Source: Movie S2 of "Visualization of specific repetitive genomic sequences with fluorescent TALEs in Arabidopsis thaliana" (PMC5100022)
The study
The authors make stable transgenic Arabidopsis plants expressing TALEs (engineered proteins that bind a chosen DNA sequence) fused to fluorescent proteins, and use them to image repeated sequences such as centromeres, telomeres and rDNA in nuclei of living, intact tissues.

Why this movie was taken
It is part of the live imaging of telomeres. It shows a root elongation zone cell expressing TALE_telo G-GFP, which targets the telomere repeat TTTAGGG; similar interstitial repeats also exist in the centromere of chromosome 1. The plant is a ku70 mutant, chosen because its telomeres are longer than in wild type. Single grayscale panel; bright means GFP. Each frame is a maximum intensity projection of a confocal z-stack, so depth is lost. 17 frames; the printed clock runs from 00:00 to 00:32, read as hours:minutes (about 2 min per frame), which fits the 2–5 min intervals in the methods. No scale bar in the frames.

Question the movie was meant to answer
How do the telomere repeat signals move over time within the nucleus, and do individual signals differ in their movement?

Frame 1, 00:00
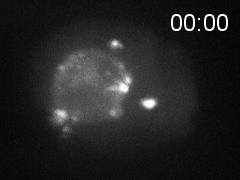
This is the interphase nucleus of a living root cell leaving division for elongation, with its telomere repeats lit by TALE_telo G-GFP bound to TTTAGGG. A diploid Arabidopsis nucleus has ten chromosomes and so twenty chromosome ends; elongating root cells often endoreduplicate, adding copies that may stay together. In other studies, Arabidopsis telomeres gather around the nucleolus [PMC8604271], while centromeric heterochromatin tends to sit at the nuclear periphery. Loss of KU70 removes a restraint on telomerase, so telomeres lengthen [PMC4231758] and each end offers more binding sites.

Here a faint, wide haze probably marks the nucleoplasm, and the brighter rounded body inside it is most likely the nucleolus holding unbound or weakly bound TALE; a dCas9 telomere probe also stained nucleoli nonspecifically in leaf cells [PMC5599988]. Most foci lie along this body's rim, including a bright adjoining pair and a cluster on the opposite side, as expected for perinucleolar telomeres, although projection could place foci above or below the body onto it. Two bright foci stand clear of it; they might be the chromosome 1 interstitial repeats, but clustered or long telomeres would look the same. About fifteen foci are distinguishable, many of them weak ones along the nucleolar edge. That is fewer than twenty, so some ends may cluster, overlap or be too dim. The movie will test whether loci move together, as in nuclear drift or rotation, or independently, and whether nucleolar association limits their mobility.

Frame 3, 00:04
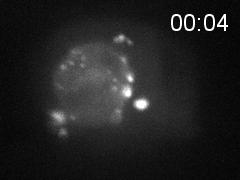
The telomere-repeat loci are moving relative to one another, so drift or rigid rotation of the nucleus alone cannot explain this interval. The brightest free locus and the nucleolar rim approach each other over both two-minute steps, cutting its distance to the nearest bright rim locus by about two-fifths. The free locus makes the larger contribution, but the near rim locus also slides toward it, mostly in the first step. That slide opens the adjoining bright pair by about half, nearly all by 00:02, so sharing the nucleolar surface does not lock two ends together. The other free locus, which already had a shoulder at 00:00, moves away from the nucleolus and now shows a distinct companion, probably two ends or chromatin copies lying close together, though a change of viewing angle could also reveal them.

Thermal motion of tethered chromatin probably contributes, perhaps with nuclear deformation; two steps cannot show whether the approach is directed, and movement in depth is hidden.

The weak foci along the nucleolar edge opposite the bright pair also rearrange from step to step.

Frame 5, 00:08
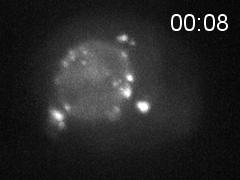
The brightest free telomere-repeat locus reverses its earlier approach and retreats from the nucleolar rim over both two-minute steps, widening its gap to the nearest bright rim locus by about a fifth. Such a reversal fits constrained wandering of tethered chromatin better than directed pulling towards the nucleolus.

The bright rim pair parts slightly and closes again, ending with about the spacing it began with, so its earlier opening has levelled off. Opposite it, a small focus below the large bright one closes on it, mostly in the second step, while a weaker focus travels along the nucleolar edge. The other free locus and its companion shift together at nearly constant spacing, suggesting linked chromatin rather than continued parting.

Several loci around the nucleolus shift in the same clockwise sense, by about 4° and almost entirely in the second step, so slight nuclear or nucleolar rotation probably contributes. The bright rim pair barely follows, and weak rim foci rearrange, so perinucleolar loci themselves differ in mobility, although motion in depth remains hidden.

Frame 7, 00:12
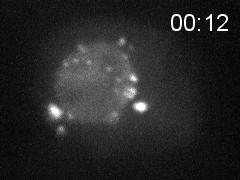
The telomere-repeat loci continue to wander within limits, and a neighbouring trio shows the largest relative movement. Beside the large bright locus opposite the rim pair, the small outer focus reverses its earlier approach, and the two move apart over both steps, roughly doubling their gap. The weaker focus on the nucleolar side swings around the large one. Opposed movements among such close neighbours argue against rotation as the main cause here, and suggest that separate chromatin segments move semi-independently.

The bright rim pair instead shifts outward together, mostly in the second step, as the adjacent nucleolar edge also extends outward. The nucleolus probably changes shape or tilts, carrying the loci with it. The brightest free locus moves inward, so both contribute to narrowing its gap to the rim by up to a fifth, a second reversal consistent with constrained wandering. The near rim locus also loosens from one compact spot into a broad signal with two lobes, as if several ends or chromatin copies were spreading apart or turning into view.

Weak foci become clearer within the nucleolar outline and the large locus brightens, while the other free locus and its companion dim. Opposite changes in one interval point to movement in depth rather than photobleaching, so the dimming need not mean TALE release.

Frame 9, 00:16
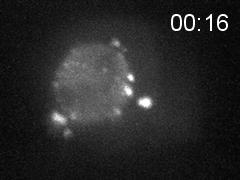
Most telomere-repeat loci now share a counterclockwise turn around the nucleolus, opposite to the clockwise drift at 00:08, so the nucleus or nucleolar region probably rocks back and forth. The brightest free locus, the large locus across the nucleolus with both neighbours, and the other free locus with its companion all join in. The trio that rearranged earlier now travels largely as a group, so local independence and shared motion alternate.

The bright rim pair again follows weakly, shifting slightly inward. The brightest free locus also retreats, widening its gap to the nearer rim locus by nearly a fifth, another reversal consistent with tethered wandering.

That rim locus changes from a broad, two-lobed signal at 00:14 to a compact spot, suggesting several ends or chromatin copies overlapping in view or drawing together. Weak foci across the nucleolus fade into its haze, mostly in the second step, while other loci stay bright; movement in depth is likelier than uniform bleaching alone, and telomere loss need not be invoked.

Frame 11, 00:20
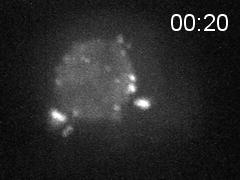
The nucleus or nucleolar region probably rocks back and then drifts. In the first step telomere-repeat loci all around the nucleolus turn clockwise by about 4°, undoing most of the counterclockwise turn of the previous two minutes. In the second step the nucleolus and most loci shift together towards the dimmer free locus, probably a drift of the nucleus or the whole cell. The brightest free locus joins the turn but not the drift, so it moves partly independently of its surroundings. Its gap to the nearer rim locus ends little changed or slightly narrower.

The bright rim pair closes its spacing by about a quarter in the first step, mainly because the far member slides along the nucleolar edge towards its partner. That slide is larger than its neighbours' share of the turn, so it adds local freedom. Both then move together at nearly constant spacing, as if the two chromatin segments stay confined near the nucleolus without being rigidly joined.

The large locus across the nucleolus dims and then recovers, and weak foci reappear over the nucleolar haze. This supports movement in depth, or small focus changes, over telomere loss or TALE release. The small outer focus beside the large locus becomes elongated and double, possibly two ends or chromatin copies coming into view.

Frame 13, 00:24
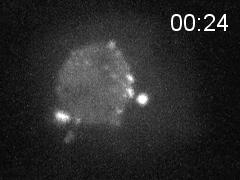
The nucleus or nucleolar region probably turns counterclockwise again, by about 5° over both steps, while drifting back from the direction it took by 00:20, so its rocking continues. The large locus, the lower nucleolar-edge focus and the dimmer free locus all fit this turn, as does the brightest free locus. The near member of the bright rim pair instead slides along the nucleolar edge toward the brightest free locus. The two approach each other and narrow their gap by about a quarter, with the free locus contributing more, mostly in the second step. The slide also stretches the pair's spacing by about a third, while the partner barely moves. This supports perinucleolar telomeres being confined but separately mobile.

The brightest free locus becomes compact and round, perhaps because its chromatin copies draw together or overlap in view; the near rim locus becomes irregular. The dimmer free locus now sits at a corner of a more angular nucleolar outline, which may reflect contact or projection, while its companion fades. The small outer focus beside the large locus dims and moves away, yet stays elongated and faintly double, so two nearby ends or copies remain plausible.

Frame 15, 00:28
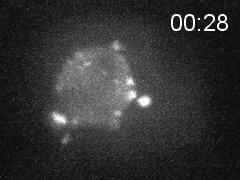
The nucleus or nucleolar region probably reverses its rocking and turns slightly clockwise, by about 2°, because telomere-repeat loci on different sides of the nucleolus follow one sense of rotation. The dimmer free locus travels over the nucleolus toward the bright rim pair, the pair shifts toward the brightest free locus, and the large locus and its small outer neighbour move the same way with nearly constant spacing. A shared drift of similar size, confined to the first step, accounts for as much of the movement as the turn.

Local freedom persists. The brightest free locus first moves slightly against the turn and joins it only in the second step, so its gap to the near rim locus narrows, then partly reopens. The rim pair's spacing changes little, so its two members mostly travel together.

The brightest free locus becomes oval again, so its roundness at 00:24 was transient and does not support lasting compaction. The dimmer free locus now stands slightly outside the nucleolar outline, weakening the case for stable contact there.

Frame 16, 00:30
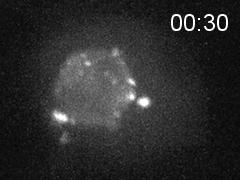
The shared drift stops and at most a weak clockwise turn of about 2° continues, while local movements stand out. The dimmer free locus makes the largest move and does not follow the turn, travelling almost straight inward to the corner of the nucleolar outline and shortening its distance to the far rim-pair member by about an eighth. The adjacent nucleolar edge also draws inward, so this locus probably follows local deformation or tilting of the nucleolus. Its return to the corner revives the possibility of a loose tether there, though projection could still mimic contact.

The brightest free locus barely moves and keeps its gap to the near rim locus, while the rim pair's spacing widens by about a tenth. Across the nucleolus, the large locus and its weak nucleolar-side neighbour approach each other, closing their gap by a tenth to a quarter. The small outer neighbour moves with the large locus and keeps its distance.

One weak focus over the nucleolus sharpens while another near its lower edge dims. Opposite changes within one interval favour movement in depth over bleaching alone.

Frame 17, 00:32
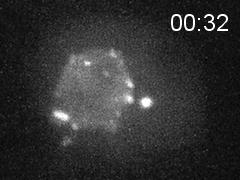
The nucleolar side carrying the bright rim pair draws inward and probably takes its loci with it. Both pair members and the dimmer free locus shift by similar amounts, and the pair's spacing barely changes. The brightest free locus instead moves slightly outward, widening its gap to the near rim locus by more than a quarter, so it does not follow this deformation or tilt.

Across the nucleolus, the weak nucleolar-side neighbour brightens and separates from the large locus, reversing its last approach and widening their gap by about a third. The small outer focus moves in a similar direction while the large locus hardly shifts. A weak focus over the nucleolus looks faintly double, possibly two chromatin copies, but one frame cannot establish splitting.

Over 32 minutes, loci combine small shared turns and drifts with individual, often reversing excursions, and nucleolar loci often move with their surroundings. Some net displacement remains: the brightest locus and the near rim locus end about two-fifths closer than they began, most of it gained in the first four minutes. This fits tethered chromatin in a shifting nucleus, without sustained directed transport. Projection hides depth, and without nuclear markers the brightest locus could be telomeric or the chromosome 1 repeat.

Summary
TALE_telo G-GFP binds TTTAGGG repeats, so its foci follow telomeres and perhaps the chromosome 1 interstitial repeats in an interphase nucleus. The long telomeres of ku70 mutants should offer more binding sites. A brighter rounded body, probably the nucleolus, carries many foci at its rim, while two prominent loci start clear of it. About fifteen foci are distinguishable at 00:00.

The loci rearrange from the first minutes. By 00:04 the brightest free locus and the nucleolar rim approach each other, and by 00:08 that locus retreats. Small shared turns alternate: about 4° clockwise by 00:08, 5° counterclockwise by 00:16, 4° back by 00:18, counterclockwise again by 00:24, then weakly clockwise to 00:30. The nucleus or nucleolar region probably rocks. Even in the strongest turns, this shared motion removes only about half of the loci's typical displacement. Individual excursions make up the rest, fitting tethered chromatin in shifting surroundings.

Some net changes remain despite the reversals. The gap from the brightest locus to the near rim locus more than halves by 00:26, about three-quarters of that in the first four minutes, then partly reopens. From 00:20 to 00:32 the dimmer free locus closes on the nucleolar outline.

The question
Partly answered. Individual signals clearly differ in their movement. Between 00:00 and 00:08 the brightest free locus approaches the rim overall and the rim pair's spacing widens, while the large locus across the nucleolus shifts less. From 00:20 to 00:32 the dimmer free locus moves inward and both rim loci slide along the nucleolar edge, while the brightest locus shifts slightly outward. Shared turning, clearest at 00:16 and 00:18, adds collective movement. In leaf cells of another plant, telomere signals likewise mix confined diffusion with longer excursions [PMC5599988].

The movie cannot establish true diffusion rates, a general effect of nucleolar association, or which loci are telomeric. It follows one nucleus, without scale, depth or independent chromosome and nuclear markers. Noise grows about fivefold while the nucleolar haze stays equally bright, as if the display were brightened to offset bleaching, so brightness cannot be compared across the whole movie.

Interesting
The probable nucleolus changes from a smooth dome with a flatter lower side at 00:08 to an angular outline by 00:32, with the dimmer free locus at one corner. Chromatin tethers might pull on it, or it might tilt or deform. The outline change is fairly clear, but the cause is uncertain. The root-hair nucleus in the study's companion movie shows an even haze without such a body, so even its identity needs a marker. Fibrillarin with three-dimensional imaging could test both.

Foci gather on or near the nucleolus, while the broad nucleoplasmic haze beyond the brightest locus holds no clear focus at 00:00 or 00:32. Chromosome ends may be arranged asymmetrically around an off-centre nucleolus. I am moderately confident, since dim ends could be missed. Nuclear-envelope and nucleolar markers in many nuclei, including wild type, would test it.

The small outer focus ends about 1.7 times as far from the large locus as it began, after a brief close approach at 00:08. It also looks double from about 00:18. This could be slow chromatin relaxation, nuclear deformation or chance wandering. The projected separation is clear, but directed movement is doubtful. Longer three-dimensional tracking, with and without actin disruption, could distinguish these.

